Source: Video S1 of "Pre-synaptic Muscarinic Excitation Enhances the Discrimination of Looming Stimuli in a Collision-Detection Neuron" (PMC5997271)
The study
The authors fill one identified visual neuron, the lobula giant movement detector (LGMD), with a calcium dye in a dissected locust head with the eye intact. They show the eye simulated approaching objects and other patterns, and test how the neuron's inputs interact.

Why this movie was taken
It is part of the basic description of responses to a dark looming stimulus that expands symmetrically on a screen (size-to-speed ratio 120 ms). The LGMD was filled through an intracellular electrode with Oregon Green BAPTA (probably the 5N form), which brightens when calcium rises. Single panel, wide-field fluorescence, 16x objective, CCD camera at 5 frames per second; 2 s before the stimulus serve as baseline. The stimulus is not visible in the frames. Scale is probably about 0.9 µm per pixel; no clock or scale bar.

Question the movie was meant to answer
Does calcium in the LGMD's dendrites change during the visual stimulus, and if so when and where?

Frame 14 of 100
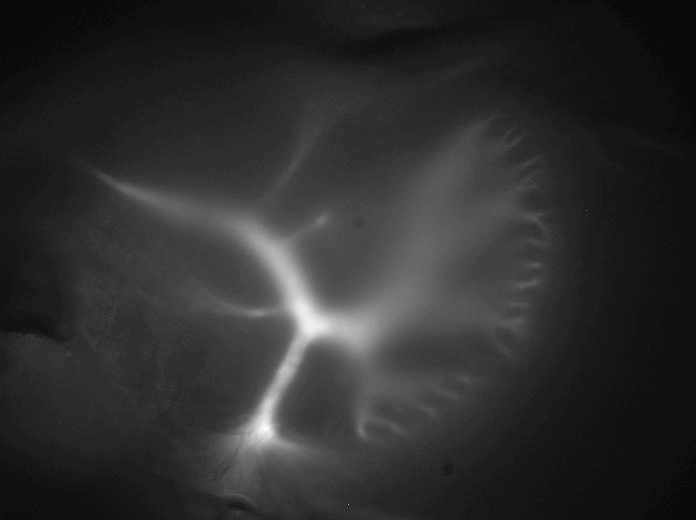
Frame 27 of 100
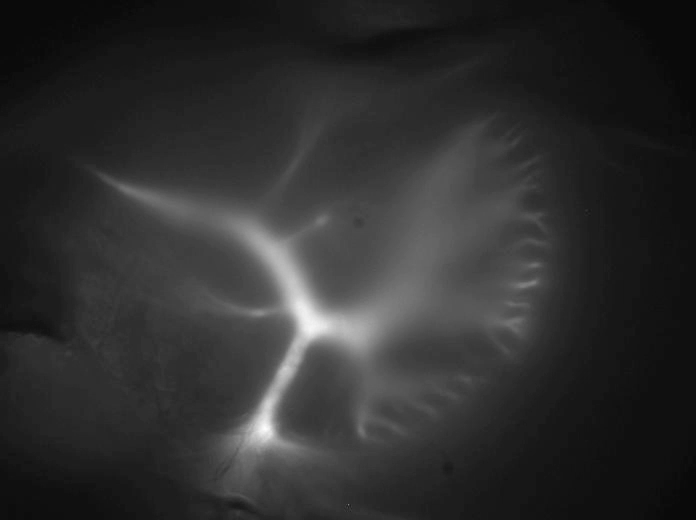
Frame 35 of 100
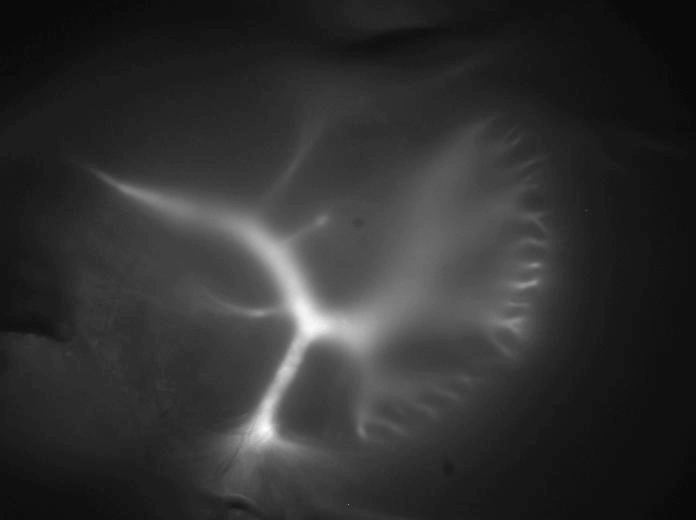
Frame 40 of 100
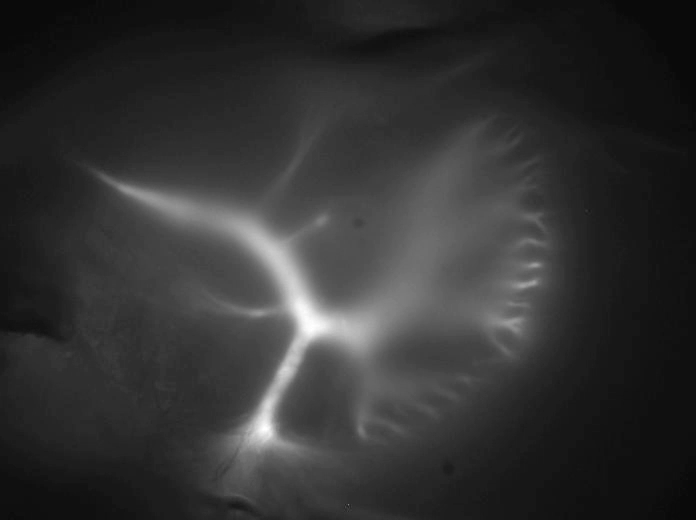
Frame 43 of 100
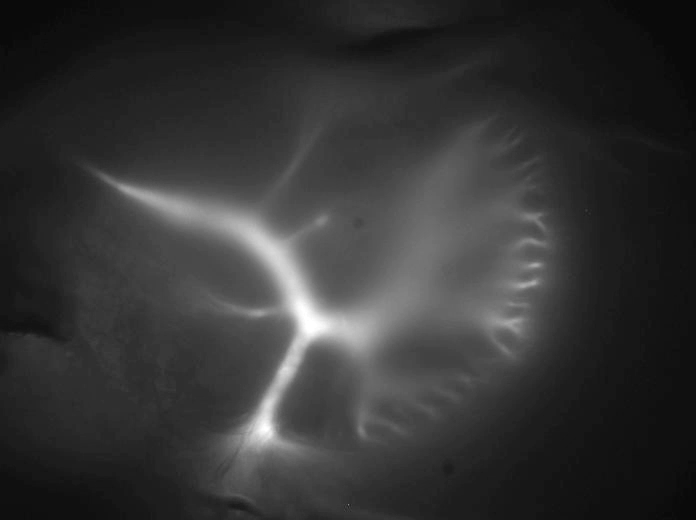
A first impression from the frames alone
A second calcium signal starts at the far end of the output neurite and builds back toward the junction. Seen: the outer neurite brightens first (about 10% at frame 27, over 25% at frame 35, about 65% at frame 43, nearly double at frame 47). The thick part nearer the junction lags (about 20-30% at frames 43-45), is still climbing at frame 47 and barely falls through frame 56. This order is opposite to spread from the dendritic fan, so the LGMD appears to have a separate site of calcium entry. Known: low-threshold calcium channels and calcium-dependent potassium channels have been placed near the spike initiation zone in earlier LGMD work. Inference: the signal reports firing or depolarisation there and could feed back on spike rate. The lag near the junction could be inward diffusion, slower filling of a thicker process, or later channel opening.

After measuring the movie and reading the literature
Output-end calcium signal in a looming-detecting neuron
In one recorded locust neuron, as a dark object apparently approached, calcium in the output process rose about a second earlier toward its far end, near where spikes are known to start, than next to the branching point, but it rose fastest at nearly the same moment everywhere, so a travelling wave is unlikely; the cause was not tested.

The tests that would settle the cause cannot be run here: no spikes, voltage, channel block or calibrated dye accompany this movie. It shows one neuron and one looming response.

The locust LGMD receives looming input on a dendritic fan and sends spikes down an output neurite. The first reader saw a second calcium signal in that neurite, beginning at its far end and building back to the junction.

The order is real in this neuron. Half-rise moves from frame 38.9 in the outer neurite to 44.3 near the junction, 1.1 s later, with clipped pixels removed. Brightness-matched pixels and three background corrections keep it. The extreme tip is not first, and the fan's central tips lead the whole neurite.

'Builds back' is only partly right. The rate of rise peaks at frames 43-46 at every position, which argues against a travelling wave. What differs is how much calcium appears early. One measurement went against my first account: after background removal the last 50 px peak late, at frames 51-76, so inward spread probably adds there. Diffusion from the outer neurite is too slow to explain the whole pattern, needing 1000-2000 um2/s.

Weaker, steeper entry toward the junction with slower clearance fits within 2-3%, as does outer dye saturation. A growing inner-to-outer ratio at small signals and the absence of a flat top weaken saturation without excluding it.

The second movie shows the amplitude gradient, but its neurite is blurred; raw timing is flat and corrected timing depends on the background chosen. It neither repeats nor refutes the lag. Its first small fan response came without neurite signal, consistent with a need for stronger depolarisation.

The second site is already known. The source paper maps it, labels it SIZ and attributes it to voltage-gated channels activated by spiking. The nearest paper I opened plots SIZ calcium over time in 17 animals. A model places low-threshold calcium and calcium-gated potassium channels at the SIZ and on half the neurite toward the dendrites. I viewed every main and supplementary figure and found no timing along the neurite. The 2009 study behind these claims could not be found.

What remains is a timing and decay gradient along one output neurite, with a hint that the outer part responds about 4 s before its peak, ahead of most firing published from other animals. Simultaneous spikes and an unsaturated, calibrated dye would decide it.

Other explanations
1. Inward diffusion. Main cause 10%; contribution to the innermost 50 px likely. For: direction, late inner peaks. From segment 190-215 or 215-240 px a fit to 4-7% is possible, but with D 500-1000 um2/s. Against: with D <= 300 the error is 8-19% for these last steps and 30-33% from 110-140 px, with innermost half-rise at about frame 67 against 45-46 observed.
2. Uniform influx with only slower filling or clearance inside, 5% alone. Plain leaky integration leaves 8-12% error in the innermost segments and predicts early signal that is absent.
3. Dye saturation outside, 12%. For: saturation plus leak fits to 2-3%; amplitudes suit OGB-1; overfilled cells saturate. Against: fit needs a ceiling of 1.0-1.2, against background-subtracted outer dF/F up to about 2 (the scale depends on background); the mid/outer ratio already nearly triples (0.20 to 0.55) while outer dF/F is still 0.03-0.26; no flat top, outer decay is fastest right after the peak (0.41/s, then 0.34). Neither fully excludes it.
4. Glow from the fan, 5% as whole cause. For: it demonstrably hid the late inner peak; distal plus ventral-fan mix fits 165-190 px to 3%. Against: the order survives three background corrections; 8-11% error further in.
5. Clipping, scaling, drift or focus, 3%.
6. Calcium-release wave, 5%. Peaks at the innermost 50 px are late, but the fastest rise is simultaneous within 3 frames.
7. No clear single cause, 5%.

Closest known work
Nearest opened: PMC9674337 (eLife 2022; passages and captions read, figures not seen). Wide-field OGB-1 imaging of LGMD with an SIZ region, field A and field C; dF/F time courses for ON and OFF looms, N = 17; dendrites lack voltage-gated Ca channels. Same second signal over time. Differs: one SIZ region; no gradient along the neurite in passages read.
PMC5997271 (source, opened): same cell type, stimulus and hotspot; peak maps only.
PMC5947989 (eLife 2018, passages opened): model with CaT and KCa at the SIZ and half the connecting neurite. Predicts graded extent; no such imaging seen.
Peron & Gabbiani 2009, the cited origin: not found in searches and not opened; it may already show the gradient.
PMC12929537 (search result only): non-linear spatial profile of spike-evoked calcium in human dendrites.
Left as new: only the position-by-position timing and decay gradient, in 1 neuron.

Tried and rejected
Registration, duplicate and saturation checks. Kymograph raw and background-subtracted. Brightness-matched pixels. Three background corrections: order kept, inner peak moved later, so my earlier statement that fluorescence peaks coincide everywhere is withdrawn for the last 50 px. Plain leaky integration: incomplete. Diffusion on raw and background-subtracted data: too slow from the outer neurite, a possible contributor over the last steps. Fan mixing: fits only 165-190 px. Saturation plus leak and power law plus leak both fit to 2-3%; decay-shape and small-signal tests weaken saturation but do not exclude it. Movie 2 timing: background-dependent. The lower limb also has an early hotspot, 5.5% at frame 27, unexplained and not pursued; a lower part of it peaks late, at frame 51. Searches did not find Peron & Gabbiani 2009.

